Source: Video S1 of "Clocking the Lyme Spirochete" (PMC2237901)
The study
The authors film live Borrelia burgdorferi, the Lyme disease spirochete, together with human blood platelets, to look at how the bacterium moves when it is in contact with a platelet. The wider interest is how phagocytic cells get hold of spirochetes. The bacteria are a low-passage clonal isolate of strain N40, added to platelet-rich plasma from heparinized human blood. The suspension is sealed between slide and cover slip and kept on a stage at 33°C. Platelets adhere to the slide, and many spirochetes to the platelets.

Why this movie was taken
It is the time-lapse record of a spirochete in contact with a platelet, following up still photographs of such pairs. It is a single-panel phase-contrast view with no stain or fluorescent marker. Playback is 16x normal speed. The printed clock runs from 11:50:58 to 11:54:09, about 191 s over 169 frames (roughly 1.1 s per frame). There is no scale bar. The paper does not identify the other cells and particles in the field.

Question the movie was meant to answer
How does a spirochete in contact with a platelet behave over time, and does its position relative to the platelet change?

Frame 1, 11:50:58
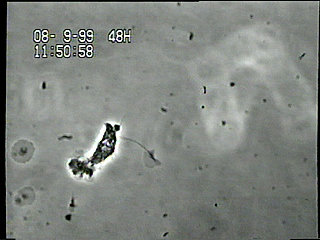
The system pairs a motile bacterium with an adhesive cell fragment. *Borrelia burgdorferi* is driven by flagella that lie in its periplasm, anchored near both poles. In other work, their rotation sends bending waves along the cell body, and it swims when the motors at the two ends are coordinated. Platelets have no nucleus. When they activate on glass they reorganize actin, extend filopodia and lamellae, and gather their granules centrally. Activated platelets also expose integrin αIIbβ3, which *B. burgdorferi* is known to bind. The experiment asks whether such contact fixes the spirochete in place or leaves it free to move against the platelet.

At this moment a long, thin, gently curved filament, most likely the spirochete, runs from a platelet with a thin, angular lamella toward a large refractile cell or aggregate. It overlaps the platelet's dense centre at one end, while the rest extends free. A platelet filopodium could look similar, so independent bending or swinging would be the test. Two platelets at the far side of the refractile mass have spread into thin discs around dark granule-rich centres, so the surface is activating them. The refractile body is unidentified; its halo hides whether the filament's far end touches it. One frame cannot show motility or firm attachment.

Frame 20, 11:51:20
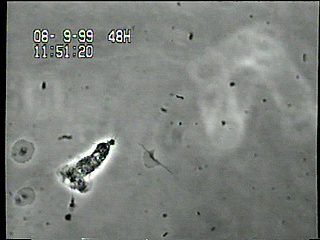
The spirochete is sliding lengthwise back and forth across the platelet, so contact holds it without fixing one point of its body. Its long free arm, first on the leukocyte-like cell's side, shortens as an arm emerges from the platelet's opposite side. By 11:51:16 it has run back to nearly its starting position, and by 11:51:20 it projects far out the other side again. The platelet barely moves, and one arm lengthens as the other shortens, which fits a motile bacterium far better than a filopodium. Periplasmic flagella probably drive each run and motor switching the reversals, while bonds form and break quickly or adhesins drift in the fluid outer membrane; the frames cannot separate these.

The refractile body, earlier possibly an aggregate, is a living, crawling cell, probably a neutrophil. It pushes out ruffling lamellae at a broad front and draws in a narrow, knobbed tail, moving away from the pair. The widening gap shows the spirochete is not tethered to it.

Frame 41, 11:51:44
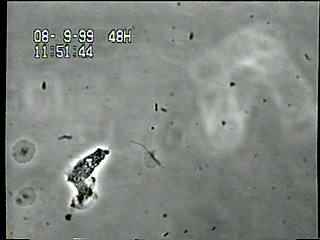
The spirochete keeps shuttling through its contact with the platelet, now with pauses between runs. Until 11:51:31 its long arm stays on the side away from the leukocyte, a pause of about 11 s. By 11:51:32 the cell has slid back, so the long arm lies on the leukocyte's side, where it bends and straightens. This run shifts it by roughly a third of its length in about 1 s, the spacing of these frames, so runs may be faster than they look and brief ones could be missed. By 11:51:44 the opposite arm has lengthened again, a partial reversal. The platelet stays put, which supports a sliding attachment that resists detachment but yields along the body axis. Pauses may mean the motors at the two ends are opposed, or that bonds briefly hold; the bending arm suggests the flagella are still active.

The probable neutrophil is turning. Its front splits into competing lobes: one withdraws while the other extends, kinking the body, and the tail follows, as expected when actin assembly shifts to one pseudopod and myosin contracts the rear. The winning lobe reaches a small spiked body, possibly a platelet; engulfment is not shown.

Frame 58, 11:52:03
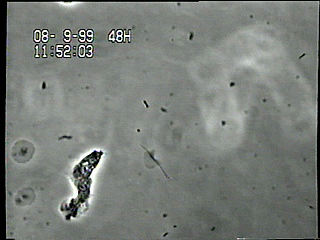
The spirochete completes the reversal begun in the last interval, then holds its place on the platelet. Within about 3 s its arm on the leukocyte side shortens and the opposite arm lengthens. For the remaining 16 s or so the balance barely changes, the longest hold so far, while the platelet stays put. The far arm still flexes, and its tip briefly looks doubled at 11:51:50, probably from fast motion during capture. The flagella therefore probably still turn, with opposed motors or a temporarily firmer adhesive contact preventing net travel. In gelatin and mouse skin, *B. burgdorferi* shows similar states, in which a wholly or partly fixed cell keeps undulating [PMC7225975].

The probable neutrophil has settled on one front. A pale, thin lamella fans out, the side lobe is drawn in, and granular cytoplasm moves through the narrow waist as the body straightens; the knobbed tail follows only slightly. This fits actin-driven protrusion with rear contraction. The lamella closes around the small spiked, platelet-like body from about 11:51:48, and by 11:51:57 dark cytoplasm covers it. The body does not move before it disappears from view, so crawling over it and engulfing it look the same here.

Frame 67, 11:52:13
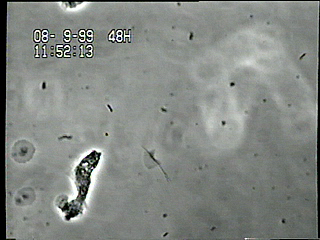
The spirochete stays held on the platelet, extending the earlier pause by about 10 s. The lengths of its two arms hardly change, and the longer arm shows only a slight flex. Opposed polar motors or a firmer set of bonds remain the likely explanations. A small rod and dot drift past together, apparently in a weak current, yet the pair does not follow them. If that current reaches their depth, adhesion is resisting it.

The probable neutrophil is redirecting its front again. From about 11:52:09 a pale, rounded lobe swells on the side facing the spread platelets, while the opposite pale lamella shrinks and darkens as granular cytoplasm fills it. Local actin assembly probably drives the new lobe, though a pressure-driven bleb is possible. Behind it the bulging body becomes a smoother column and the tail shifts slightly, consistent with cortical contraction pushing contents forward. The fate of the spiked, platelet-like body remains unclear, because the cell's front still covers it. A second refractile, granular cell, possibly another leukocyte, is moving into view.

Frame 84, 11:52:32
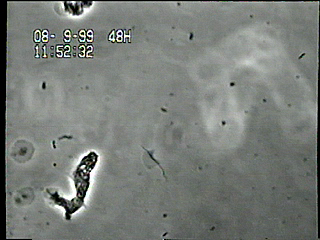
The spirochete remains parked on the platelet, so this hold has now lasted about 45 s. Its two arms keep nearly the same lengths, but the longer one changes from almost straight to wavy by about 11:52:22. The cell body is therefore still bending without net sliding, probably because the flagella turn while adhesion or opposed polar motors block travel; passive flexing in the current is also possible. The drifting rod tumbles and travels in step with the dot, which favours flow over swimming.

The probable neutrophil commits to the lobe facing the spread platelets. Granular cytoplasm streams into this lobe from 11:52:16, and its smooth, rounded edge becomes a ragged, thin fringe, favouring an actin-rich pseudopod over a simple bleb. Meanwhile the former front narrows to a wedge at the elbow, and the tail shifts only slightly. Probably the two fronts compete for actin and membrane while myosin contracts the loser. The second granular cell advances farther into view and shows a pale lamella on one side, supporting its identity as another crawling leukocyte.

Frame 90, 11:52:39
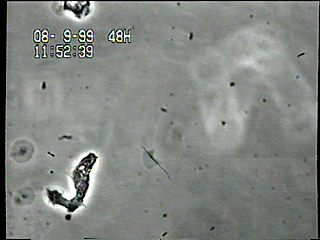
The probable neutrophil finishes withdrawing its former front. The narrow wedge left at the elbow draws up and rounds off between 11:52:32 and 11:52:39, so the cell becomes a smooth bend with one remaining front. Cortical contraction probably does this as the old front's adhesions release. The elbow still covers the place where the spiked, platelet-like body stood, so the body's fate stays open. Meanwhile granular cytoplasm thickens the lobe facing the spread platelets and its pale fringe narrows, so filling outpaces edge advance; the tail barely moves.

The spirochete remains held on the platelet, now for just over 50 s. Its longer arm swings slightly outward and straightens from wavy to nearly linear, with little change in the balance of arm lengths. The hold therefore still permits bending, whether flagella or fluid flow drive it.

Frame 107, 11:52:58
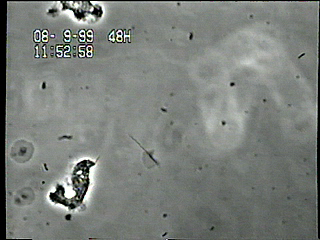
The spirochete breaks its minute-long hold and slides through the platelet contact again, so the hold was reversible. Its arm away from the probable neutrophil still dominates until 11:52:49, when that arm bends into a sharp hook. By 11:52:52 the opposite arm has lengthened; the cell slips partly back by 11:52:55, then runs farther toward the leukocyte side by 11:52:58, while the platelet stays put. The hook just before sliding suggests renewed or reorganized flagellar motor activity, perhaps a switch at one pole, although bond release could equally have freed a cell already pushing. The tip also curls at 11:52:45 with no slide, so bending alone does not predict a run.

The probable neutrophil turns its front once more. A pale lobe appears on the inner side by 11:52:46 and darkens as cytoplasm fills it, curling the front back toward the body and away from the spread platelets. The tail, nearly stationary before, now draws in, leaving a thin strand from about 11:52:49, probably a retraction fibre still stuck to the glass as myosin contracts the rear. A small pale protrusion at the elbow by 11:52:58 could be a bleb or new lamella.

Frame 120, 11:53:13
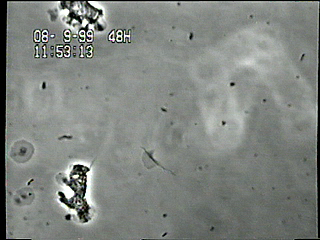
The spirochete pauses, then slides back through its platelet contact, so the latest hold lasts only about 6 s. Its long arm stays on the probable neutrophil's side until about 11:53:04, shortens by 11:53:05, and by 11:53:06 the opposite arm is the longer one. That arm kinks at 11:53:11 and is straighter by 11:53:13, while the platelet stays put. Flagellar reversal probably drives the run; the kink after sliding suggests the cell body is still actively bending, though flow could contribute.

The probable neutrophil repolarizes at its elbow. The small pale protrusion there swells into a broad lobe by 11:53:09, and granular cytoplasm then pours in behind a pale rim. It is therefore becoming a new front, whether it began as a bleb or an actin-rich lamella. The curled former front thins and withdraws from the spread platelets. A second pale, rounded lobe bulges from the flank nearer the tail, so polarity is not yet settled. The rear draws in, lengthening its strand, which supports a retraction fibre still anchored to the glass.

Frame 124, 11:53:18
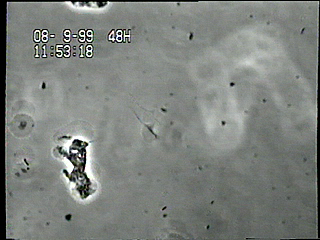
The spirochete reverses again after holding for about 10 s. Its longer arm stays on the side away from the probable neutrophil until 11:53:16. By 11:53:17 the opposite arm is the longer one, and it remains so at 11:53:18. Both reach and speed fit a motor-driven run along a yielding adhesive contact. The pair stays together as the stage moves; the faint second filament at 11:53:18 is a blended image of that shift, not another spirochete or a division.

The probable neutrophil still has no single front. Dark cytoplasm fills more of the flank lobe, the curled former front shortens, and the elbow lobe keeps its pale rim, so protrusion and contraction probably continue to compete. Its change of position is stage movement, not crawling. The round dark dot that lay beside its elbow does not shift with the cells, so it lies in the optics and played no part in the cell's turning.

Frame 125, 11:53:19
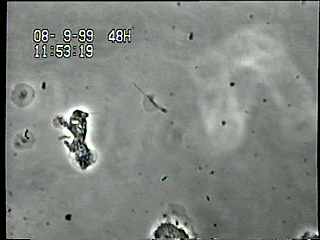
The spirochete-platelet pair stays joined through the rest of the stage shift. Both end up the same distance away as the spread platelets and the probable neutrophil, so the displacement is not swimming or crawling. Relative to the platelet, the spirochete's longer arm still lies on the same side as at 11:53:18. It looks slightly shorter, with a little more body emerging opposite, which may be the start of another slide. That change is small, and the earlier frame was blended. The dark knob at the far tip is the fixed optical particle lying over it, not a bacterial swelling.

The probable neutrophil hardly changes in a second: its flank lobe, pale-rimmed elbow lobe and tail strand all persist, so polarity remains unsettled. The shift also settles what the cell met earlier. The spiked, platelet-like body has left no image at its old place in the field, so it belonged to the specimen and moved with it; its new place is still under the neutrophil. Another granular cell with a ragged, thin margin, probably a spreading leukocyte, enters through stage movement, so its own migration cannot be judged.

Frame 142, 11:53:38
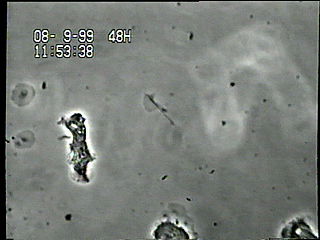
The spirochete completes the slide hinted at a second earlier. By 11:53:22 its arm on the probable neutrophil's side has shortened and the opposite arm has lengthened. That arm bends sharply at 11:53:26 and the cell slips partly back until 11:53:27, when the two arms are of similar length. It then slides out again within about 2 s, and by 11:53:35 nearly all the free length lies on the far side, where it stays. The platelet remains in place, so active flagella probably keep working against a contact that yields along the cell's length.

The probable neutrophil resolves its competing fronts into one axis. Its flank lobe collapses to a ragged remnant, and the pale rim at the elbow shrinks to a spiky stub. Meanwhile the cell's leading end elongates away from the tail, the waist thickens with granular cytoplasm, and a new pale lobe appears by 11:53:38. The tail strand fades, probably a retraction fibre releasing or retracting.

With the spread platelets stationary, another refractile cell advances farther into view, consistent with crawling. A drifting rod crosses one spread platelet without being caught.

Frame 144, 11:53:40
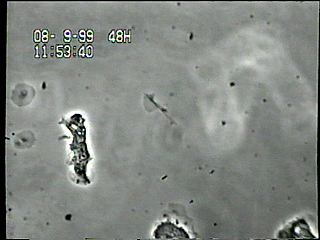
The spirochete holds its position on the platelet for these two seconds, with nearly all its free length still on the side away from the probable neutrophil. The far arm goes from straight and crisp to fainter and slightly wavy toward its tip by 11:53:40, with little change in reach. This fits bending or tilting out of focus without net sliding, as in the earlier holds. Rotating flagella could drive it, but the interval is too short to exclude passive flexing.

The probable neutrophil consolidates its single axis. The pale lobe at its leading end creeps slightly forward and dark granular material shows along its margin, while the spiky stub at the old elbow shortens. Probably actin assembly continues at the chosen front as cortical contraction draws in the losing protrusion; the knobbed tail barely moves.

The leukocyte-like cell entering view pushes its near edge farther in while the spread platelets stay fixed, which supports active protrusion or crawling.

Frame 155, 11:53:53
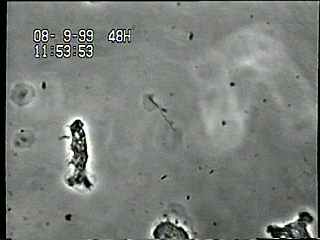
The spirochete makes a complete round trip through its platelet contact in about 8 s. Its far arm hooks at 11:53:43 as a short arm emerges on the probable neutrophil's side. That second arm dominates at 11:53:44–11:53:46, then the cell slides back, with the far arm long again by 11:53:49. From about 11:53:50 its near tip lies over the platelet and almost all its length on the far side, still not detached. As at 11:52:49 and 11:53:26, a hook accompanies the reversal, which fits a flagellar motor switching direction, although the hook could also be the body buckling against the contact.

The probable neutrophil now crawls along its single axis: its tail end advances while the spread platelets stay put, and the old elbow stub is almost fully withdrawn. Its leading lobe widens, and granular cytoplasm fills it as two prongs beneath a pale rim, probably actin-led spreading with rear contraction. The leukocyte-like cell still entering view extends two diverging lobes, which confirms active shape change.

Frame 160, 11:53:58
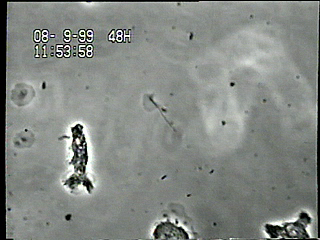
The spirochete stays held at its near end on the platelet, with nearly all its length still on the far side. It changes from slightly wavy to almost straight by 11:53:58, with little change in reach. Its last run therefore ended in another hold without detachment. Adhesion near the end of the body may now be resisting a run that would carry it off, although opposed or paused motors would also fit, and five seconds is no longer than earlier brief holds.

The probable neutrophil draws in its rear faster than its front advances. The tail moves toward the front while the spread platelets stay fixed, and granular cytoplasm pushes farther into the two diverging prongs, leaving a narrow neck behind them. Myosin contraction at the rear probably drives this forward flow. The fork suggests that the front is beginning to split again, with a pale lamella still joining the prongs. The leukocyte-like cell at the field edge thickens and slightly extends its nearer lobe.

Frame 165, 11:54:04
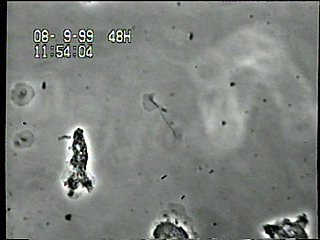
The spirochete remains held by its near end on the platelet, extending this hold beyond 10 s. Most of its body still lies on the far side with little change in reach, though it goes from almost straight to slightly kinked just outside the platelet. The contact thus keeps resisting detachment while the free body can bend; flagellar rotation is the likely driver, but passive flexing cannot be excluded over so small a change.

The probable neutrophil keeps drawing its rear forward, with the tail tapering as it advances past the stationary spread platelets. Its flank now clears most of the place where it overran the spiked, platelet-like body, and no compact dark body is left there. The cell has therefore probably taken the body up or carried it along, although the bright halo at its edge and the lack of a view of uptake keep this open. At the front, granular cytoplasm breaks into the pale lobe ahead of one prong from about 11:54:02, forming a dark knob by 11:54:04. A thin pale margin also widens along that side, so this prong may be gaining over the other. Rear contraction probably pushes contents into a newly actin-supported lamella, although both prongs persist and polarity is not settled. The leukocyte at the field edge draws in one knobbed lobe.

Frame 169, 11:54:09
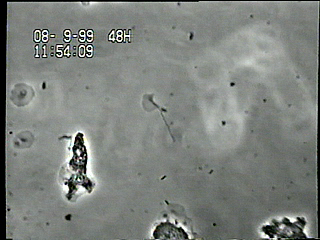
The spirochete ends the movie still held near one end on the platelet, so its last hold has lasted about 18 s. Its free arm swings slightly toward the probable neutrophil's side and straightens, with no second arm emerging opposite. A rod and a dot drift the same way as this swing while the pair stays put, so weak flow could explain it as well as flagellar bending. Over the whole record, contact confines the spirochete without fixing it: holds and reversing slides alternate along its length, but it never detaches.

The probable neutrophil keeps crawling, its tail and front now advancing by similar amounts. Granular cytoplasm fills the gap behind the dark knob, making one prong longer, while a pale, rounded lobe swells from the flank behind that prong by 11:54:09. Rear contraction probably drives this filling; the lobe could be a pressure-driven bleb or a new actin-rich lamella. The other prong persists, so the front is still divided.

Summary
A spirochete with periplasmic flagella probably pushes against an adhesive contact on an activated platelet; neither motors nor bonds are visible. The contact resists detachment but lets the body slide along its length, while the platelet stays in place. The spirochete shuttles from 11:50:58 to about 11:51:47, one arm lengthening as the other shortens; a run can shift it by about a third of its length between frames 1 s apart. It then holds for about a minute, still bending, until 11:52:49. Similar fixed but undulating states are known in gelatin and mouse skin [PMC7225975]. Sliding resumes with repeated reversals, including a full round trip at 11:53:42–11:53:50. It ends held near one pole until 11:54:09. The joint shift at 11:53:16–11:53:19 is stage movement.

Nearby, a probable neutrophil crawls and repeatedly redirects its front. Competing lobes fill with granular cytoplasm or withdraw, its tail strand fades after 11:53:13, and by 11:53:38 it has one axis. Its front forks again by 11:53:58. This fits actin-driven protrusion with rear contraction. At 11:51:41–11:51:57 it overruns a small spiked, platelet-like body, which is no longer visible where it stood once the cell's flank moves off after 11:53:58. It never visibly engages the spirochete. The two spread platelets hardly change.

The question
The spirochete stays in contact with the platelet throughout, but its position along the contact changes repeatedly. At 11:50:58 its long arm lies on the neutrophil's side; at 11:52:13 and 11:53:13 the opposite arm is longer, with a short arm still on the first side; at 11:54:09 almost all the body lies on the far side. The intervening frames show reversals, especially 11:51:16–11:51:20, 11:51:31–11:51:32, 11:52:49–11:52:58 and 11:53:42–11:53:50. The movie answers the descriptive question clearly for this pair. With one frame per second it gives only a lower limit on speed, and could miss brief excursions during holds. It answers the mechanism only partly: it cannot separate rapidly exchanging bonds from adhesins that move in the outer membrane, as proposed for crawling *Leptospira* [PMC7225975], or motor pauses from firmer adhesion. One pair also cannot show how typical this is.

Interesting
1. The free arm hooks or bends sharply as reversals begin at 11:52:49, 11:53:26 and 11:53:43. This could mark a motor switch at one pole, or buckling against the contact. Confidence is low to moderate: the tip also curled at 11:52:45 without a slide, and a kink at 11:53:11 followed one. Faster imaging of many reversals, with chemotaxis mutants that rarely reverse, would test it.

2. The last slide stops with one end over the platelet, and that end holds for about 18 s. The pole may adhere more strongly, or the motors may have stalled. Confidence is low, from one long terminal hold. Optical-trap pulling at poles and mid-body, with adhesin mutants or αIIbβ3 blockade, could separate these.

3. The probable neutrophil overruns and probably takes up or carries off a platelet-like body, yet moves away from the platelet-bound spirochete and never approaches it. It may not sense this spirochete, or may simply have met the other body first. The lack of engagement is clear; uptake and indifference are guesses. Tracking many leukocytes near platelet-bound, free or opsonized spirochetes, and near platelets alone, would test it.

